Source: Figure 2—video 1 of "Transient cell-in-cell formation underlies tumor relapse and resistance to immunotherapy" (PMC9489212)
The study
The authors treat mouse tumours with T-cell-dependent immunotherapies, collect the tumour cells that survive, and ask how these cells differ from untreated cells and why tumours come back.

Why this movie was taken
It follows live tumour cells after removal from treated mice. The cells are B16F10 mouse melanoma cells carrying a nuclear label, either H2B-GFP (green) or H2B-tdTomato (shown orange). Mice were injected with labelled cells and given immunotherapy (probably anti-CD40, TNFα and anti-TRP1 antibody, as in the related figure panel; not stated for the movie). The caption says single cells were sorted from the tumours; they were then cultured, most likely in a flat-bottom 96-well plate in an IncuCyte live-cell imager. Single panel: fluorescence over a greyscale transmitted-light image. The printed clock runs from 0 h to 20 h; the frame interval is not stated (about 20 min if evenly spaced). Field 0.34 × 0.30 mm; scale bar 200 µm.

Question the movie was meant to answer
How do the sorted single tumour cells behave in culture over time, and does the arrangement of green and orange cells relative to each other change?

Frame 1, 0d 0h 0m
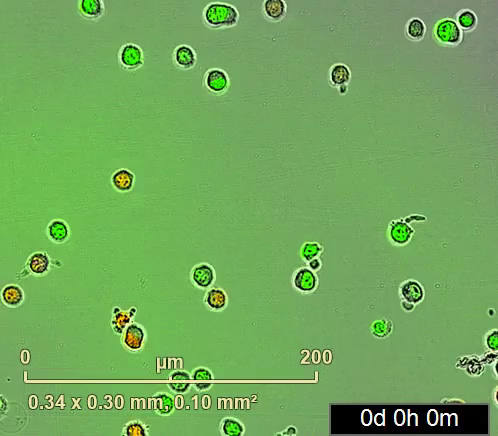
These are B16F10 mouse melanoma cells that survived T-cell-dependent immunotherapy and were sorted out of the tumour. Each carries a histone H2B fusion bound to its chromatin, GFP in some cells and tdTomato in others, so the label follows the nucleus and tells separately marked cells apart. In culture, B16F10 cells normally attach through integrins, spread, crawl and divide. T cells kill such targets mainly by delivering perforin and granzymes across the plasma membrane. The experiment asks what survivors do once that attack is gone, and whether GFP and tdTomato nuclei change their arrangement, for instance whether cells separate, fuse, or lie one inside another.

At the start the cells are not yet spread: nearly all are round, mostly about 15 µm across, as expected soon after detachment and sorting. Most sit alone, and a few touch, including a GFP–tdTomato pair. Several carry small blebs or stubby processes, which could be early attachment or stress, and shrivelled unlabelled debris suggests that some cells have died. In some larger cells the H2B signal fills only one side, leaving a dark crescent of cytoplasm. That could be an ordinary off-centre nucleus or an enclosed cell pushing it aside; one frame cannot decide, and no cell clearly contains both labels.

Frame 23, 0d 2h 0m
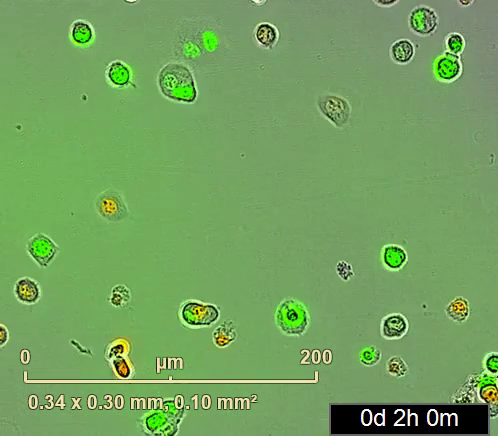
Surviving cells are attaching and, in several places, neighbours are coming together inside one outline. The GFP–tdTomato pair was only touching until about 40 min. By 1 h it shares a peanut-shaped border, and at 2 h the tdTomato nucleus lies beside the GFP signal within it. In a central GFP pair, the smaller cell is drawn into its larger neighbour's outline between 1 h and 1 h 20 min. The GFP ring around a dark centre that follows is not proof of enclosure, because the smaller cell already carried such a glow at 20 min while merely alongside; it probably sits above focus, nested or on top. Near the top a spreading GFP cell draws a brighter neighbour into its contour. The labels stay separate, which fits one cell enclosing another, probably by actomyosin-driven invasion or engulfment. Early fusion or tight overlap is not excluded.

Other cells flatten and become angular, as integrin adhesion would produce. One large GFP cell spreads thin by 1 h 40 min and reveals two nuclei, so at least one large cell was binucleate or held a second cell. A ragged tdTomato cell near the bottom breaks into compact pieces, probably dying.

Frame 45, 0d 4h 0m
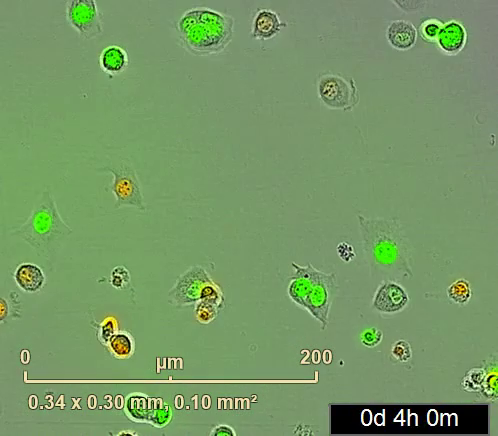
The joined cells are partly coming apart as they spread, which argues against fusion in these pairs. The central GFP body, with its ringed inclusion at 2 h, shows a round, bright cell at its edge by 2 h 20 min. That cell then flattens, leaving two intact nuclei side by side by 3 h 20 min. The GFP–tdTomato pair splits into two round cells by 2 h 40 min. Its GFP cell then spreads, with the tdTomato cell still round on its margin. An inner cell leaving alive would fit, perhaps because spreading pulls the outer cell flat; cells that were only stacked would look similar.

Joining also continues: the binucleate GFP cell near the top meets the neighbouring two-nucleus cell by 2 h 40 min, and by 4 h about four nuclei share one smooth contour, as a cluster or a nested structure. Single GFP cells spread within 20–40 min, probably through integrin adhesion and actin-driven lamellipodia. Several ragged cells stay small and unspread, probably damaged or dying.

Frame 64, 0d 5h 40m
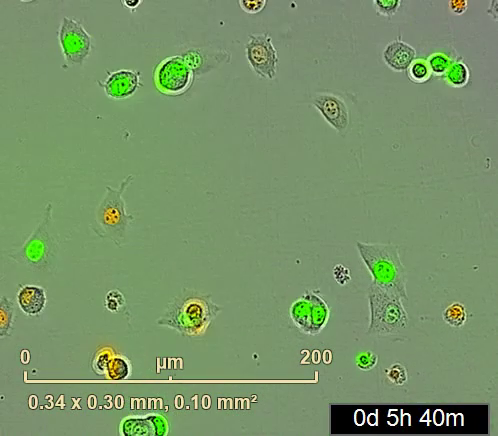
The paired cells keep switching between one shared contour and separate bodies, so their joining looks reversible. Near the top, the four-nucleus cluster resolves by 4 h 20 min into a large round GFP cell and a smaller neighbour, which then flattens and sends out a thin process. The central two-nucleus GFP body stays spread until 5 h 20 min, then rounds within 20 min around two intact nuclei separated by a dark cleft. Rapid loss of adhesion with cortical actomyosin contraction would explain this. The tdTomato cell at the margin of the spread GFP cell moves over its centre. Its tdTomato glow extends beyond its dark rim, as from a cell raised above focus, so it may well be lying on top rather than re-entering. A second, ragged tdTomato body, beside this pair since 1 h 40 min, now touches them; it is probably a dying cell.

At upper right, a large GFP cell becomes irregular at about 5 h and resolves into two round labelled bodies, by division, release of an inner cell, or fragmentation. By contrast, a dim GFP cell spreads against a brighter neighbour, and their nuclei stay distinct, so contact alone need not lead to joining.

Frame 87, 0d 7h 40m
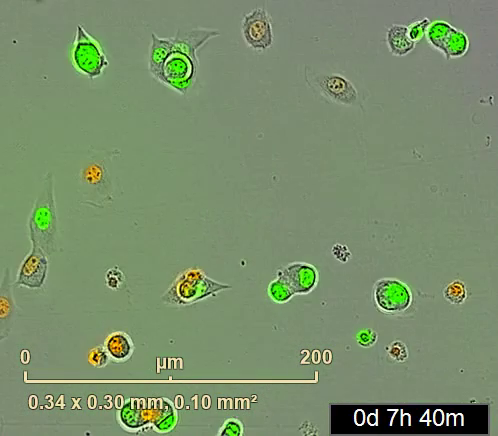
The clearest cell-in-cell structure so far appears near the top, where the large round GFP cell flattens by 6 h 40 min and exposes a round, sharply rimmed cell within its outline. The outer GFP signal lies as a crescent beside this rim, while the round cell keeps its own intact nucleus. An enclosed cell under cortical tension, pressing the host nucleus aside, would produce this; a rounded cell sitting on top remains possible.

Two neighbouring GFP cells at upper left touch by 7 h 20 min and form one rounded body by 7 h 40 min. The spread GFP pair at lower right, which I cited as contact without joining, retracts from 6 h 20 min and rounds into one body by 7 h 20 min, so its joining was only delayed. Retraction with actomyosin contraction probably drives it.

Joining remains unstable elsewhere: the central pair pulls into a dumbbell, and the upper-right bodies merge, then become two-lobed. In the bottom cluster, tdTomato signal now lies between two GFP signals, so labels mix there without blending.

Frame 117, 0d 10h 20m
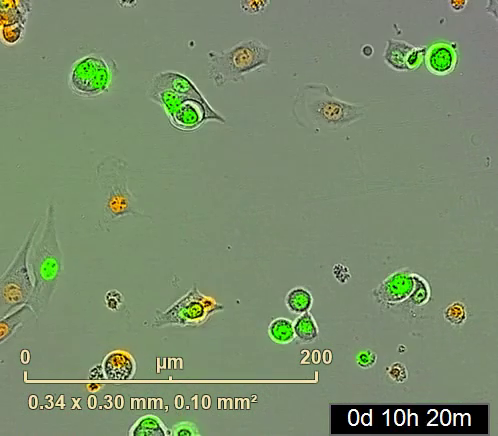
At least one surviving cell is dividing while it stays attached to its partner. In the central pair, one GFP cell rounds up at 9 h 20 min, its H2B-labelled chromatin forms a bar across the cell at 9 h 40 min, as a metaphase plate would, and by 10 h a narrow waist separates two GFP masses. By 10 h 20 min the daughters stand beside the undivided partner, so mitosis supplied the third cell.

The cell-in-cell candidates keep rearranging with intact nuclei. Near the top, a round rimmed cell sits centrally over or inside the cluster until 9 h 20 min, within a GFP ring that may be its own out-of-focus glow, since isolated round cells show one too. It shifts to the margin by 9 h 40 min and bulges out by 10 h 20 min, through partial release or sliding off the top. At upper right, the two-lobed GFP body compacts into one smooth sphere by 9 h, probably under cortical actomyosin tension. The lower-right body pulls into a bright and a weakly labelled lobe at 9 h, then overlaps again, so these two cells had not fused.

In the mixed pair, the ragged tdTomato body moves to the GFP cell's edge, while the round tdTomato cell stays over its nucleus. Lone spread cells keep crawling and remodelling their protrusions, so joining is not universal.

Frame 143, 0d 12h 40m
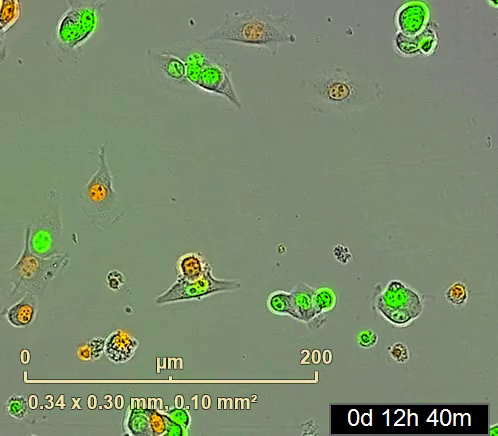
The round tdTomato cell of the mixed pair is coming away from its GFP partner, further evidence against fusion. It overlaps the spread GFP cell until about 11 h 40 min, is distinct and round by 12 h, and by 12 h 40 min its nucleus sits outside while the GFP cell stretches beneath. Live release driven by spreading fits, but a cell sliding off the top would look the same. Separation of the labels is incomplete, because the smaller, ragged tdTomato body still overlies the GFP nucleus.

Near the top, the rimmed cell stays half out for about two hours. Its rim fades only between 12 h 20 min and 12 h 40 min, leaving GFP nuclei in a row. It has probably flattened against the substrate, so this exit was slow.

The central trio packs together by 12 h 20 min, then reopens as a row of three, so the two daughters rejoin their old partner after dividing. The lower-right body instead gathers its neighbour into one outline again. A granular tdTomato cell near the bottom loses its smooth border and turns ragged, probably dying. Lone tdTomato cells keep extending and retracting processes without joining.

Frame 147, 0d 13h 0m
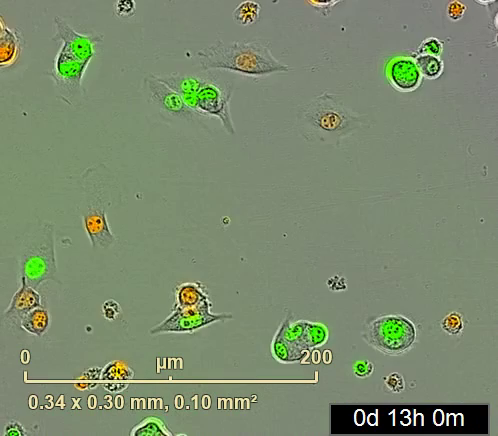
The joined cells keep cycling between compact and spread forms without settling. The central trio, a row at 12 h 40 min, draws into one outline around three separate nuclei, while the upper-left GFP pair flattens into an angular shape with its two nuclei still separated by a cleft. Shifts between cortical contraction and adhesion-driven spreading would explain both. The lower-right pair becomes one oval with a single central GFP signal, probably overlapping or nested nuclei. In the upper cluster, one GFP signal now curves around a dark, granular round body, as an enclosed cell or vacuole might cause.

In the mixed pair, a small tdTomato patch lies over the GFP cell, below the round tdTomato cell. It is most likely the ragged tdTomato body that has stayed with this pair for hours, so it need not mean transfer of label; whether it lies on the GFP cell or inside it cannot be told.

The lone tdTomato cell replaces its thin process with a broad lamella on the same side, implying rapid repolarization. The whole field has jumped, so shifts shared by all cells are not migration.

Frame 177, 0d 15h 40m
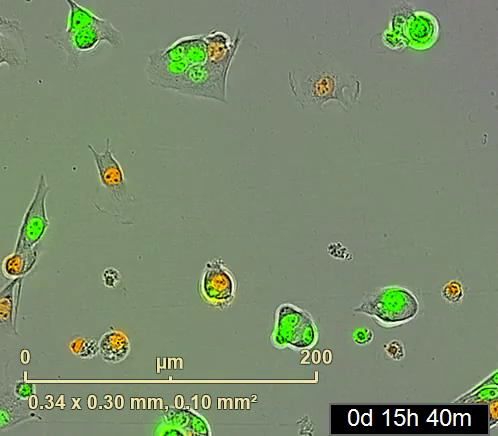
Labelled neighbours are drawing together again, and for the first time a spread tdTomato cell joins the upper GFP cluster. It meets the cluster's edge by 13 h 20 min, lies along that edge from 14 h 20 min, and by 15 h 40 min contracts against it inside a nearly continuous contour. The cluster has flattened around four intact GFP nuclei without clear borders, so tightly packed, nested or multinucleate cells all fit.

The mixed pair loses its spread shape by 14 h 20 min, stays two-lobed until 15 h, then becomes one compact body with tdTomato over GFP. Loss of adhesion and cortical contraction probably pull it together; enclosure or overlap is unresolved. The ragged tdTomato body ends up on the GFP cell's far side, outside the new shared outline. The central trio likewise compacts again.

The solitary tdTomato cell repeatedly swaps lamella and tail between opposite ends, implying unstable polarity. The lower-right GFP body extends a tapered process, probably through renewed adhesion.

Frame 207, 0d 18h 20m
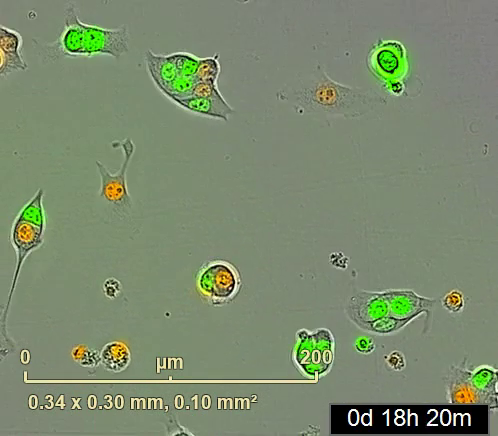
Cells inside the shared bodies are dividing as well as joining. In the upper cluster, the tdTomato chromatin loses its sharp outline at 16 h 20 min, and by 16 h 40 min two small rounded tdTomato cells lie at the cluster's edge. No other tdTomato cell arrives, so this is division; both daughters are drawn back against the GFP cells by about 17 h 20 min.

The lower-right GFP body probably divides too. Its bright nucleus loses most nucleolar spots at 16 h 20 min, lengthens by 16 h 40 min and becomes two bright nuclei by 17 h. Only one bright and one weak nucleus were visible when these cells lay spread earlier, and no third cell joined, so division is likelier than a nucleus hidden by overlap, although no metaphase plate was caught. Spreading then exposes the weak nucleus in its own lens-shaped compartment.

Two-label joining takes its most nested form: the mixed pair, irregular until about 17 h, rounds up by 18 h 20 min into a smooth sphere in which a sharply rimmed tdTomato cell presses GFP into a crescent. Cortical contraction around an enclosed cell would produce this; a cell overlapping from above could look similar.

At the left, a GFP and a tdTomato cell merge into one spindle outline, but a border between them persists, arguing for close adhesion rather than fusion.

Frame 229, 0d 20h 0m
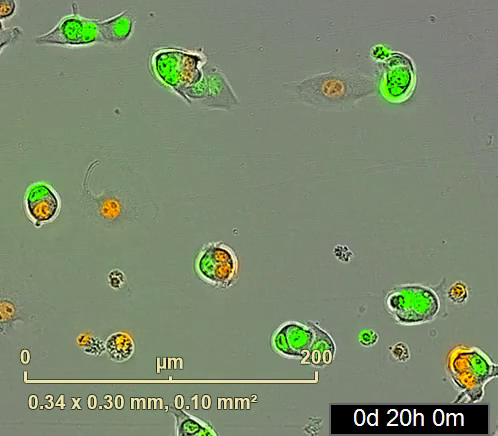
Joining and separation stay dynamic to the end, and division goes on within them. In the central mixed sphere, the single tdTomato nucleus turns coarse and loses its sharp outline at 18 h 40 min, and by 19 h two tdTomato nuclei lie either side of a pale septum, both pressed against the undivided GFP crescent. The tdTomato cell has most likely divided without leaving its partner; in entosis, too, inner cells can divide inside the host (PMC9102690). In the upper-left pair, one GFP nucleus becomes uniform at 18 h 40 min, two small GFP bodies replace it at 19 h, and one daughter spreads away while the other stays, so division explains why two nuclei remain.

The lower-right GFP body separates fastest. Its three compartments, with borders between their nuclei, are packed tightly at 19 h, then pull into two round cells by 19 h 20 min. The larger cell re-spreads beside a small dark body by 19 h 40 min, and all share one oval outline with overlapping GFP at 20 h. These were separate cells rather than one common cytoplasm, probably re-gathered by cortical contraction.

The left spindle withdraws its tail by 19 h and rounds with its GFP–tdTomato border intact. In the upper cluster, one GFP cell spreads outward while GFP and tdTomato neighbours contract together. Labels remain distinct, which favours reversible cell-in-cell or tight clustering over fusion.

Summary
B16F10 cells that survived immunotherapy begin as mostly single, round cells, then attach, spread and repeatedly pull labelled neighbours into shared outlines. Integrin adhesion probably flattens these bodies and cortical actomyosin contraction rounds them up; neither was measured. The first joining appears by 1–2 h, and partial separation by 2 h 20 min–4 h. Near the top, a sharply rimmed GFP cell lies within or on GFP-labelled neighbours by 6 h 40 min and bulges out by 10 h 20 min. The central mixed pair parts and rejoins: tdTomato overlies GFP at 5 h 40 min, sits outside at 12 h 40 min, and presses GFP into a crescent at 18 h 20 min. Joined cells also divide: a metaphase plate and then two daughters appear in the central GFP pair at 9 h 40 min–10 h 20 min, tdTomato daughters in the upper cluster at 16 h 40 min, and probably two tdTomato nuclei from one inside the mixed sphere at 19 h. By 20 h, GFP and tdTomato nuclei share compact outlines in the centre, at the left, in the upper cluster and at lower right. Other cells stay single, and several remain shrunken and are probably dying. In other work, perforin and granzymes kill by crossing the target's membrane, so an outer cell could shield an inner one, but no T cells are tested here.

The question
The movie answers this partly. It clearly shows that surviving cells gather and separate repeatedly, and that GFP and tdTomato cells change from mostly apart at 0 h to several compact mixed bodies at 20 h. Part of the rise in nuclei per body comes from division, so counting nuclei overstates joining. Distinct nuclei and internal borders (15 h 40 min, 18 h 20 min, 19 h), with separation at 2 h 40 min and 12 h 40 min, favour reversible cell-in-cell formation over fusion. Release of living inner cells is known from entosis (PMC9102690). The crescent at 18 h 20 min is the best mixed-label evidence for enclosure. However, this single focal view cannot exclude stacking or tight packing, rings of label around round cells can be out-of-focus glow, and nuclear labels do not show plasma membranes. Without untreated cells or T cells, it cannot show that therapy causes this behaviour or that it protects cells.

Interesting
1. Shrunken, ragged cells persist without clear uptake even during long contact: a small GFP body touches the upper-right cells for most of the movie, and a ragged tdTomato body stays with the central mixed pair from about 3 h and still lies at its rim after 16 h. Joining may favour viable partners over dying ones. Confidence is low to moderate, because these are few cases. Mixing annexin V-positive and live labelled cells would test this.

2. A lone tdTomato cell left of centre keeps one nucleus for 20 h while repeatedly reversing its protrusions, whereas several joined cells divide. Survivors may differ in whether they have resumed cycling, or partners may help. Confidence in the single nucleus is fairly high; in arrest, low, because one cell over roughly one cycle proves little. A FUCCI cell-cycle reporter and longer imaging would help.

3. Multi-nucleus bodies switch between round and flat, sometimes within 20 min, and inner cells seem to emerge as outer ones flatten. Contractility may set entry and exit. Confidence is high for the shape change, moderate for the link. ROCK or myosin inhibition during confocal imaging with membrane labels would test it.

